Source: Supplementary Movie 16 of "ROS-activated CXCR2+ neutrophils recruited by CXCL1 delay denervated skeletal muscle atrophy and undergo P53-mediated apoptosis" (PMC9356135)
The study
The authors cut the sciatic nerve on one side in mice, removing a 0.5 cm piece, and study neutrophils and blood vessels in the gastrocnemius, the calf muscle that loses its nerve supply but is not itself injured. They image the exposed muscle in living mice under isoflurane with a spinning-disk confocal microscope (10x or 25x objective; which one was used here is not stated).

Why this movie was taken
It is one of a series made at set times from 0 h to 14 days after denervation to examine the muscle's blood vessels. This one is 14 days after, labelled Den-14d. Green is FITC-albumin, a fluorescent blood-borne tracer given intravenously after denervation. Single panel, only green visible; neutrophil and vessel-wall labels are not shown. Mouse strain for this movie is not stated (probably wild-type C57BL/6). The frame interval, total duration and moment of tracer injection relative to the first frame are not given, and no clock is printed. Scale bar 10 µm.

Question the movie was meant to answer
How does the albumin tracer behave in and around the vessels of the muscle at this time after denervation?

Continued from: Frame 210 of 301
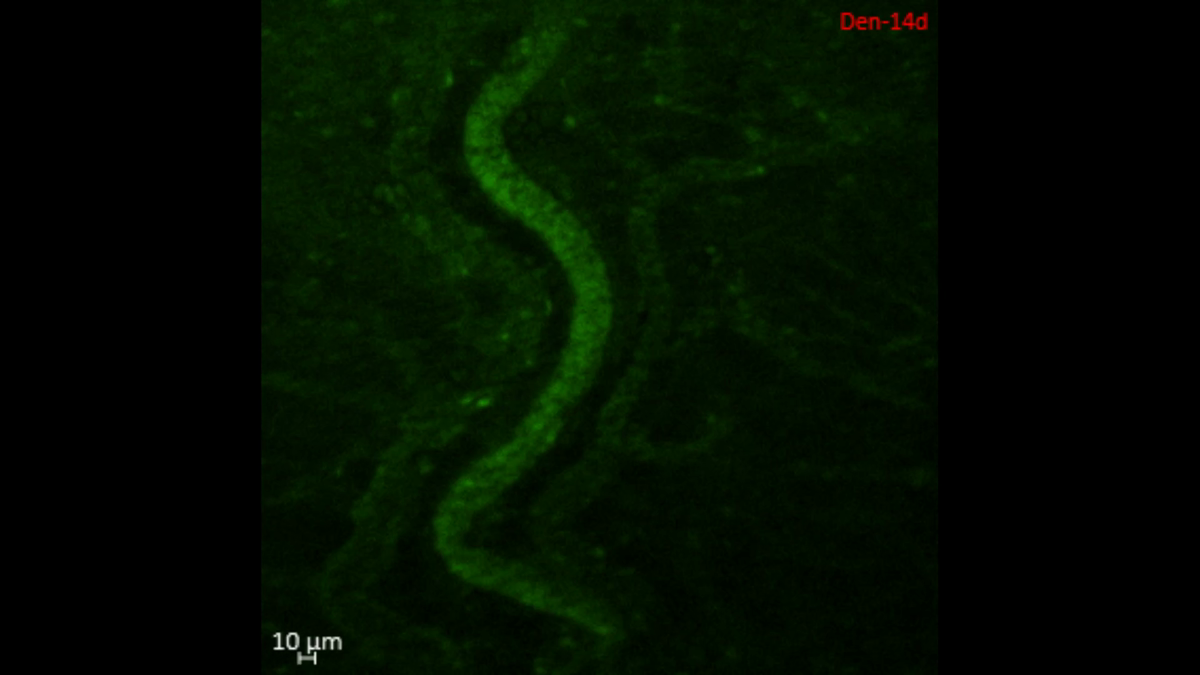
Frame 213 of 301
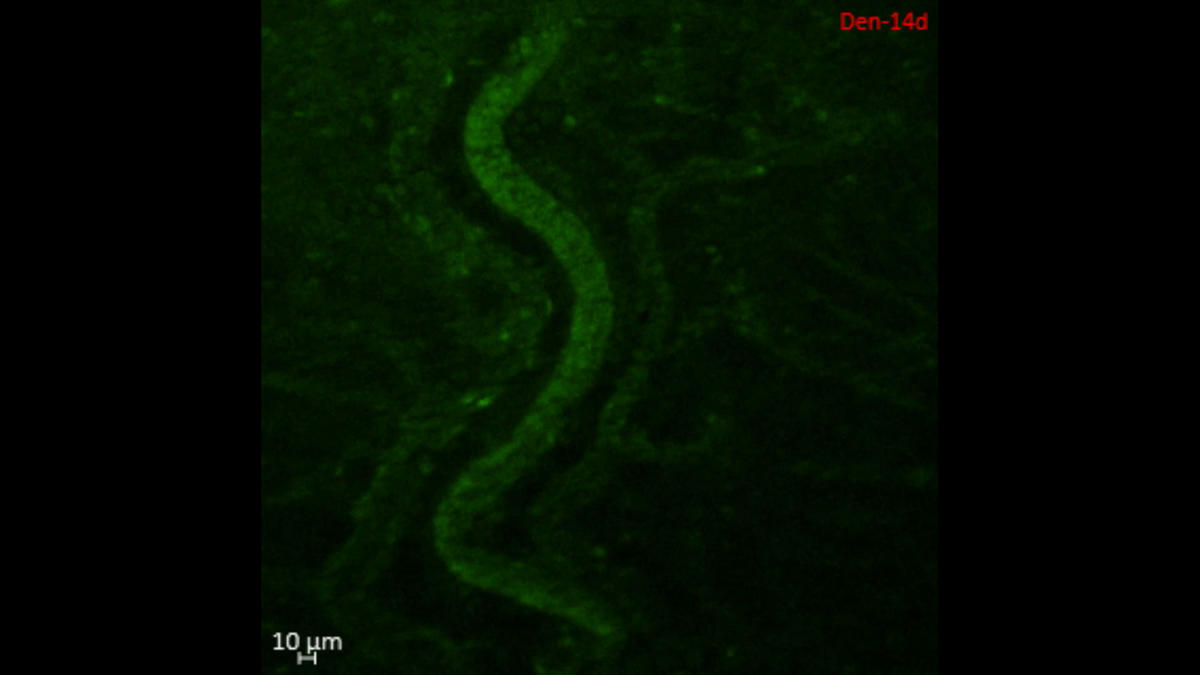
The middle vessel dims again between one exposure and the next, and its wall still shows no albumin escape. Its central and upper lumen lose about a fifth of their brightness and the lower bend a quarter by frame 213, while the upper bend hardly changes, yet the tissue along both edges stays dark and the central width holds. The narrow vessel stays level and the left vessel changes only slightly, so tracer is not being lost from the blood as a whole. A change this fast and this local is more likely a passing difference in plasma and red-cell content than clearance of tracer.

In the lowest stretch one side stays dimmer than the other, as it did near frame 195. This recurrence fits side-by-side streams of unequal red-cell content, or a local difference in depth, better than repeated constriction.

The faint streaks above the lower bend and the grain of the upper bend are in the same places as before. They probably belong to the wall or overlying tissue and are not evidence for or against flow.

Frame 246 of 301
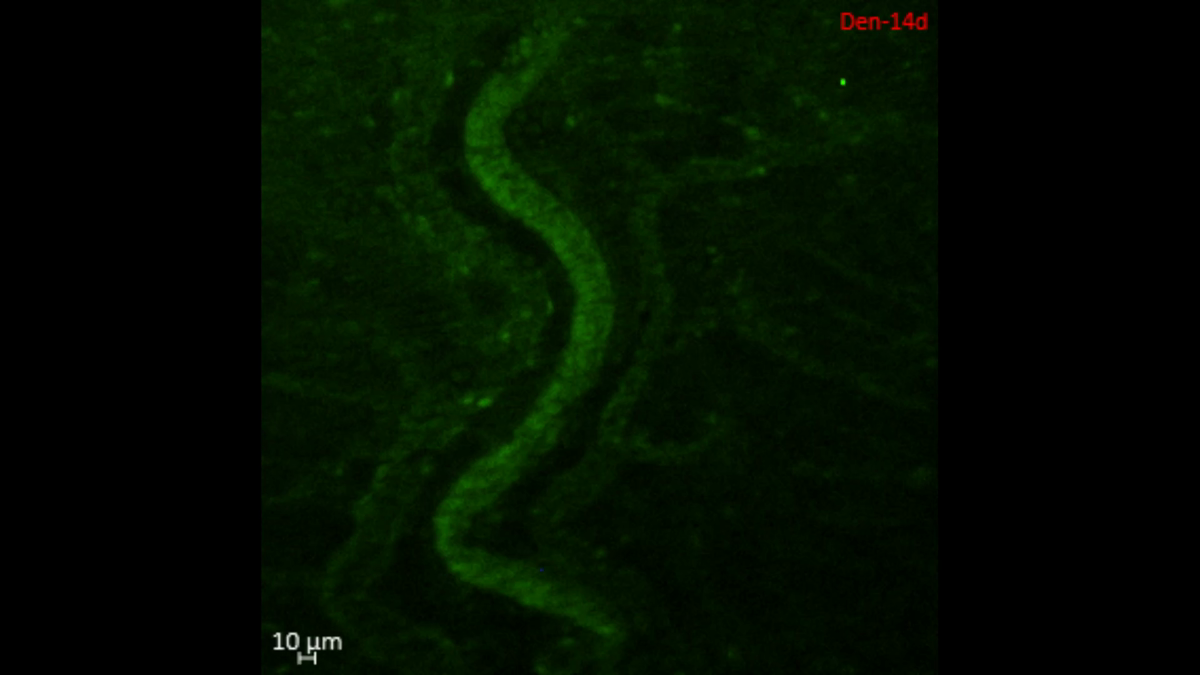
The middle vessel keeps its albumin through this interval, with no lasting change in its width. Its brightness rises and falls repeatedly. The lowest stretch brightens at frames 216 and 222, with the upper lumen following one exposure later each time, at 219 and 225; it dims near frame 234 and is bright again at 246. The tissue along both walls stays dark. Systemic loss of tracer or a fresh bolus should affect every perfused vessel, but the left and narrow vessels do not share these swings, and small fixed spots nearby do not go in and out of focus with them. Varying plasma and red-cell content in this one vessel is therefore the likelier cause, with local movement of the vessel still possible.

The order suggests the change travels from the lower end upward, but this alone does not settle the direction of flow, given the opposite drift of the mottle at frames 166 to 169. The oblique streaks of the lower bend keep their places, so they are not red cells in layers along the flow.

The haze beside the left vessel rises only slightly, together with the general tissue signal, and the paired spots stay in place, so neither new leakage nor cell migration is evident. A slow leak still cannot be excluded.

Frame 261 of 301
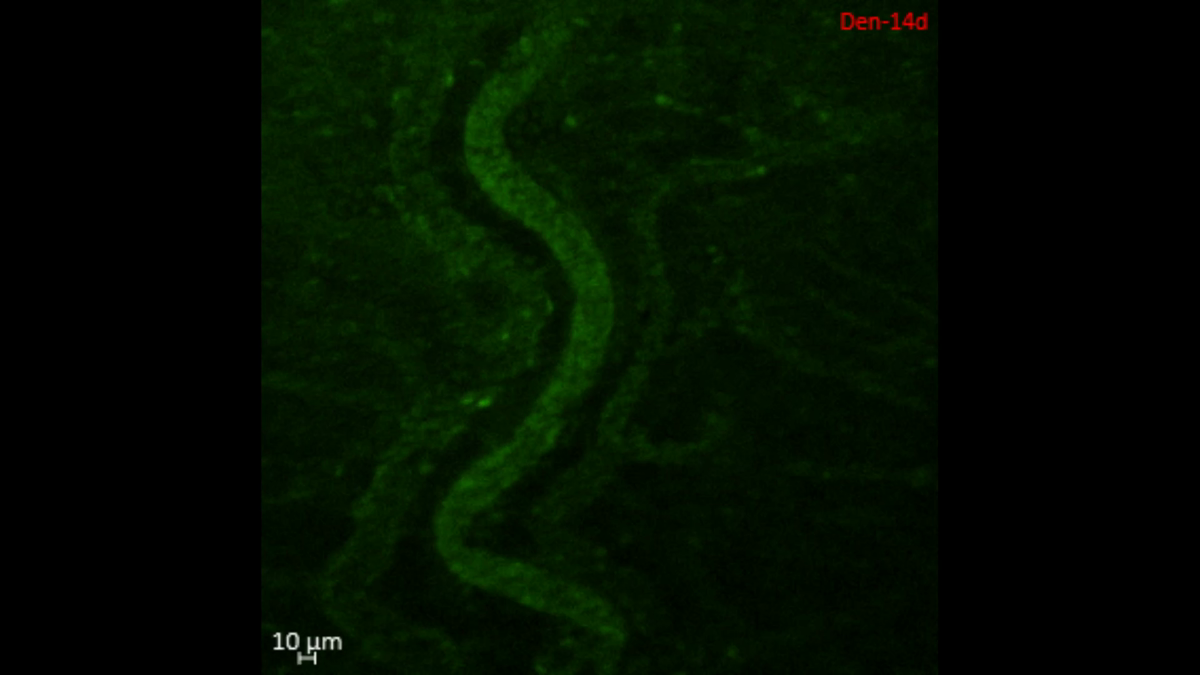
The middle vessel still holds its albumin as its brightness falls again. The lumen stays bright to about frame 255, then dims by roughly a fifth in its upper part by frame 261. Its grain keeps the fixed pattern throughout, so passing red cells are not resolved here and blood is probably still moving too fast to show them. The vessel's width holds and the dark bands along its walls do not fill, so the dimming is not visible leakage.

The lowest stretch loses some peak brightness but is now evenly filled from side to side, and can be followed further around its turn. If one side had been occupied by a red-cell-rich stream, that stream has gone; a local change in depth could look the same.

The left vessel gains a clearer outline and a more evenly filled lower lumen, and the muscle with little tracer brightens slightly as well. Because tissue outside the vessels shares this slower change, a small depth shift probably contributes to it. Some of the signal I called haze beside the left vessel is therefore probably plasma within that vessel, lying out of focus, although older leaked tracer could still contribute.

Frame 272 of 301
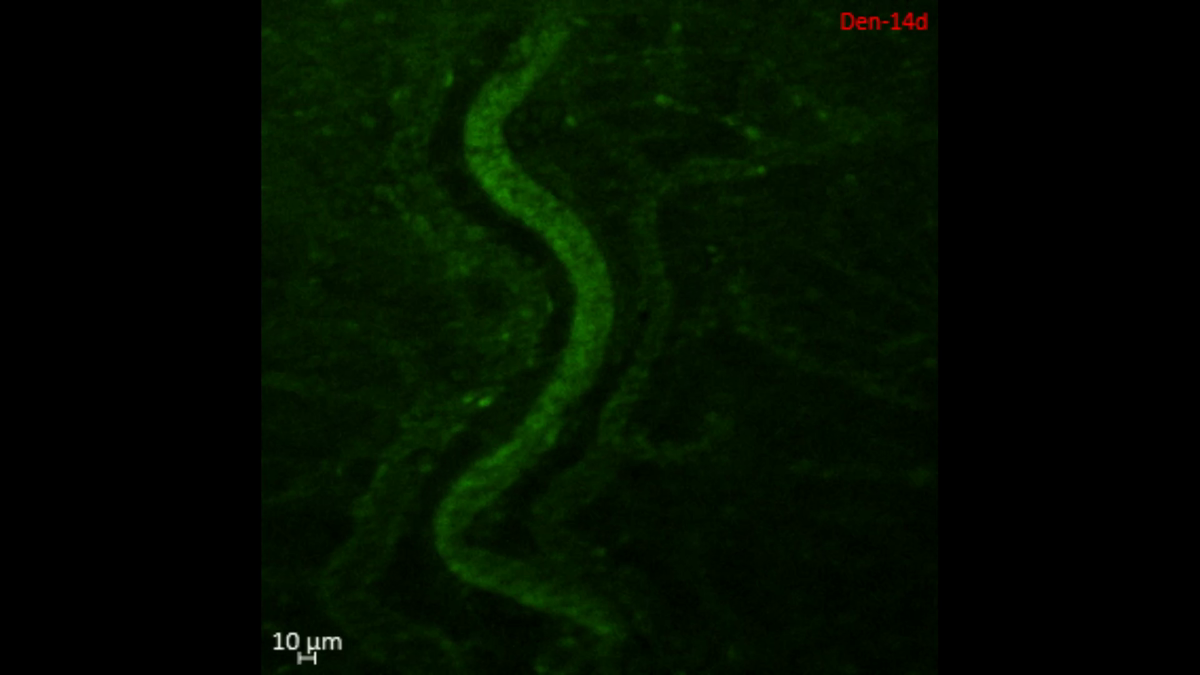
Blood in the middle vessel briefly slows again, and its wall keeps the albumin in. A coarse mottle begins to show at frame 264, fills the whole vessel at frame 267 and is gone by frame 270. It differs from the fixed grain and from the mottle at frames 166 and 178, and the left vessel and muscle show nothing like it. The dark gaps are probably red cells that moved slowly enough to be caught within one exposure.

As the mottle clears, the lumen brightens from its lower end: the lowest stretch and lower bend gain over a third at frame 270, and the upper lumen follows at frame 272 while the lowest stretch already dims along one side. The same sequence of slowing then brightening from below occurred at frames 178 to 189. A pause that lets plasma and red cells redistribute, followed by resumed flow, could produce it; a breath that both squeezes the vessel and moves it is another possibility. The tissue along both walls stays dark and the central width holds, so there is no visible new leak.

A thin dark line across the upper bend stays in the same place at frames 261, 265 and 272. It is therefore probably not a red cell; it may be a wall fold or a structure lying over the vessel.

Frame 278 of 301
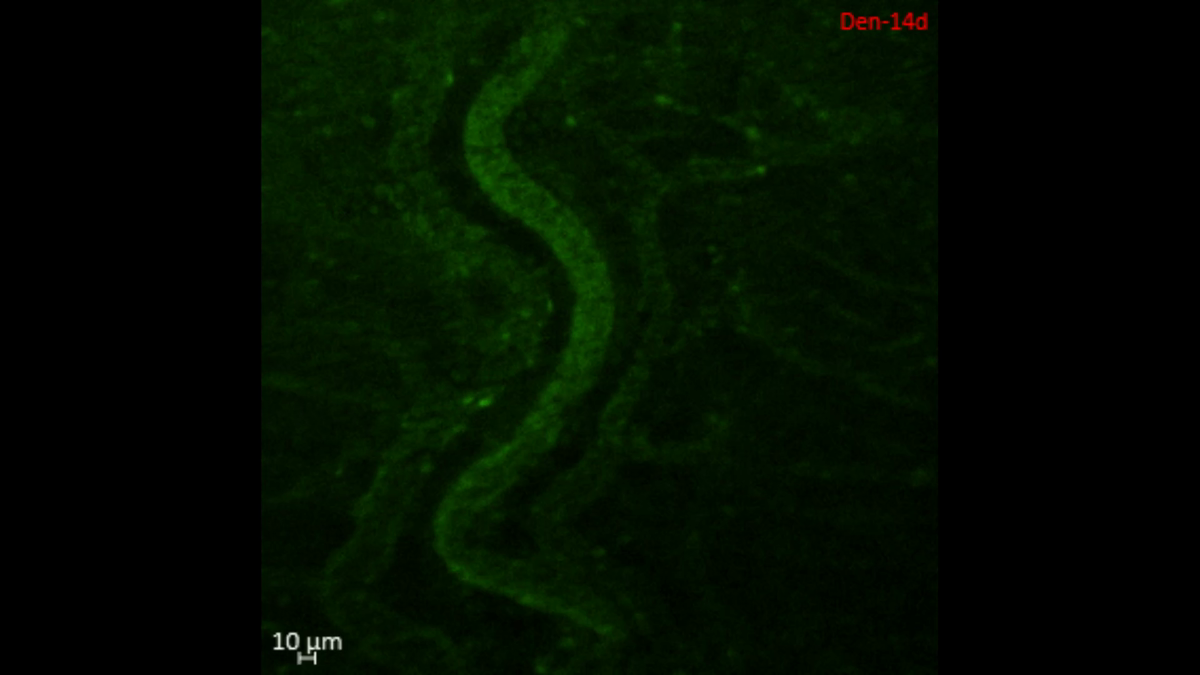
The middle vessel keeps its albumin while its signal dips again. The whole lumen dims from frame 272 to 278, by about a fifth in its upper part, yet the dark bands along its walls gain no haze and the central width holds, so the lost brightness has not gone into the muscle. The lowest stretch again fades mostly along one side. The left and narrow vessels stay nearly level, so the change belongs to this vessel, probably through its plasma and red-cell content.

The thin vessel joining the top of the narrow one is faintly visible again by frame 278. A slow depth change could bring it back into view, so this does not show new plasma entering a capillary, and it weakens the recruitment idea from frame 41.

The plasma no longer shows the coarse mottle of frame 267, so blood is probably moving too fast again to resolve its cells. The dark line across the upper bend stays in place, which supports a fixed wall fold or overlying structure.

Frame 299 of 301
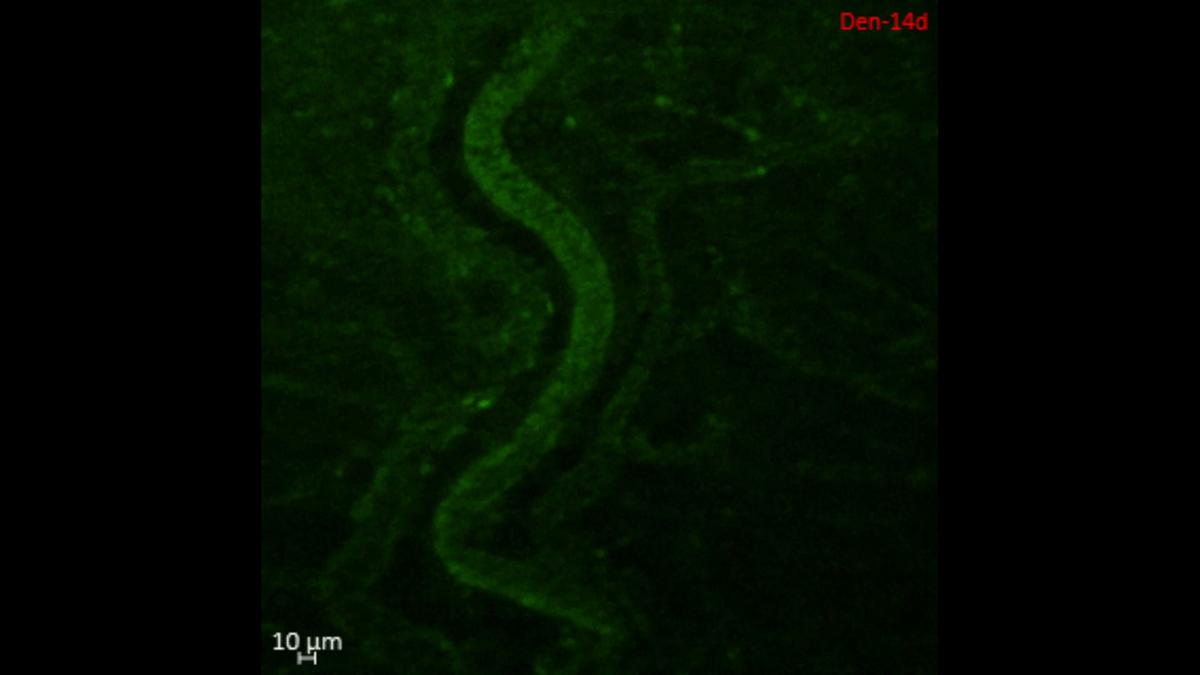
The vessels are steady to nearly the end of the movie, with the middle vessel still holding its albumin. The repeated surges of brightness have stopped, and the lumen fades only slightly. The dark bands along its walls gain no haze, its width is unchanged, and the signal around the left vessel does not build up.

No coarse mottle appears in this interval, so blood has probably not slowed as it did near frame 267; its cells are too blurred to follow. The grain that is visible, including the dark line across the upper bend, sits in the same places as before and still fits fixed structure in or over the wall.

Two weeks after denervation, then, the endothelial barrier in these vessels shows no visible ongoing leak, and the middle vessel still carried moving blood during the recording. Whether the barrier was always tight or had recovered needs the earlier time points. Slow escape, or leakage before recording began, remains possible without a clock or the injection time.

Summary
Endothelial junctions and the glycocalyx normally keep most albumin in the plasma. In this calf muscle, 14 days after denervation, the middle vessel kept FITC-albumin inside its wall throughout the movie. Its central width stayed a little over 20 µm, and the dark bands beside it never filled.

All three winding vessels already held tracer at frame 1. By frame 157 the middle vessel was about 40% brighter and the left and narrow vessels 10 to 20% dimmer, a slow change that a drift in depth probably explains. From frame 183 the middle vessel surged and dimmed repeatedly, at 189, 210, 225, 246 to 252 and 272, with its lower end usually leading its upper end by one exposure. Neighbouring vessels and small fixed spots did not follow, so varying plasma and red-cell content is likelier than a tilting focal plane, constriction or systemic tracer loss.

Blood was moving. Most of the grain in the lumen is fixed and is not red cells, but at frames 166 to 169, 178 and 264 to 267 a coarse, changing mottle filled the whole middle vessel, probably red cells seen as flow briefly slowed. Between frames 166 and 169 it crept about 7 µm from the upper bend toward the lowest stretch. No clock is given, and each image is repeated for about three frames, so speeds in µm per second cannot be given.

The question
The movie answers this partly. Tracer remained in the vessels, with no visible ongoing leak, and the middle vessel was perfused. The clearest evidence is the middle vessel at frames 1, 157, 189, 246 and 299: its lumen changes brightness while the signal in the band along its edge stays within about a tenth of its starting level and ends no higher. The haze around the left vessel does not build up, and some of it is probably plasma out of focus.

The left and narrow vessels are too blurred for a firm verdict. Slow escape, leakage balanced by clearance, or leakage before recording cannot be excluded, because the timing and injection moment are unknown. Whether the barrier had recovered needs the earlier time points and an uninjured control.

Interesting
First, twice the flow slowed, and within one or two exposures of its recovery the lumen brightened from the lower end upward (frames 178 to 189 and 267 to 272). The sequence is clear, its cause is not. The upward brightening and the opposite drift of the mottle at 166 to 169 disagree about flow direction, unless that drift was brief backflow. Fast line scanning with labelled red cells, alongside a breathing trace, would settle both.

Second, a fixed grain and oblique streaks, with a thin dark line across the upper bend, persist in the middle vessel from start to end. They could be wall folds, mural cells wrapped around the vessel or overlying fibres. I am confident they are fixed, but not what they are. A z-stack with endothelial and mural-cell labels would tell.

Third, paired bright spots stay beside the left vessel from frame 1 to 299. They could be perivascular macrophages that took up albumin, attached leukocytes or autofluorescent deposits. Their immobility is clear, their identity unknown. Imaging before tracer injection, then with macrophage and neutrophil markers, would separate these.

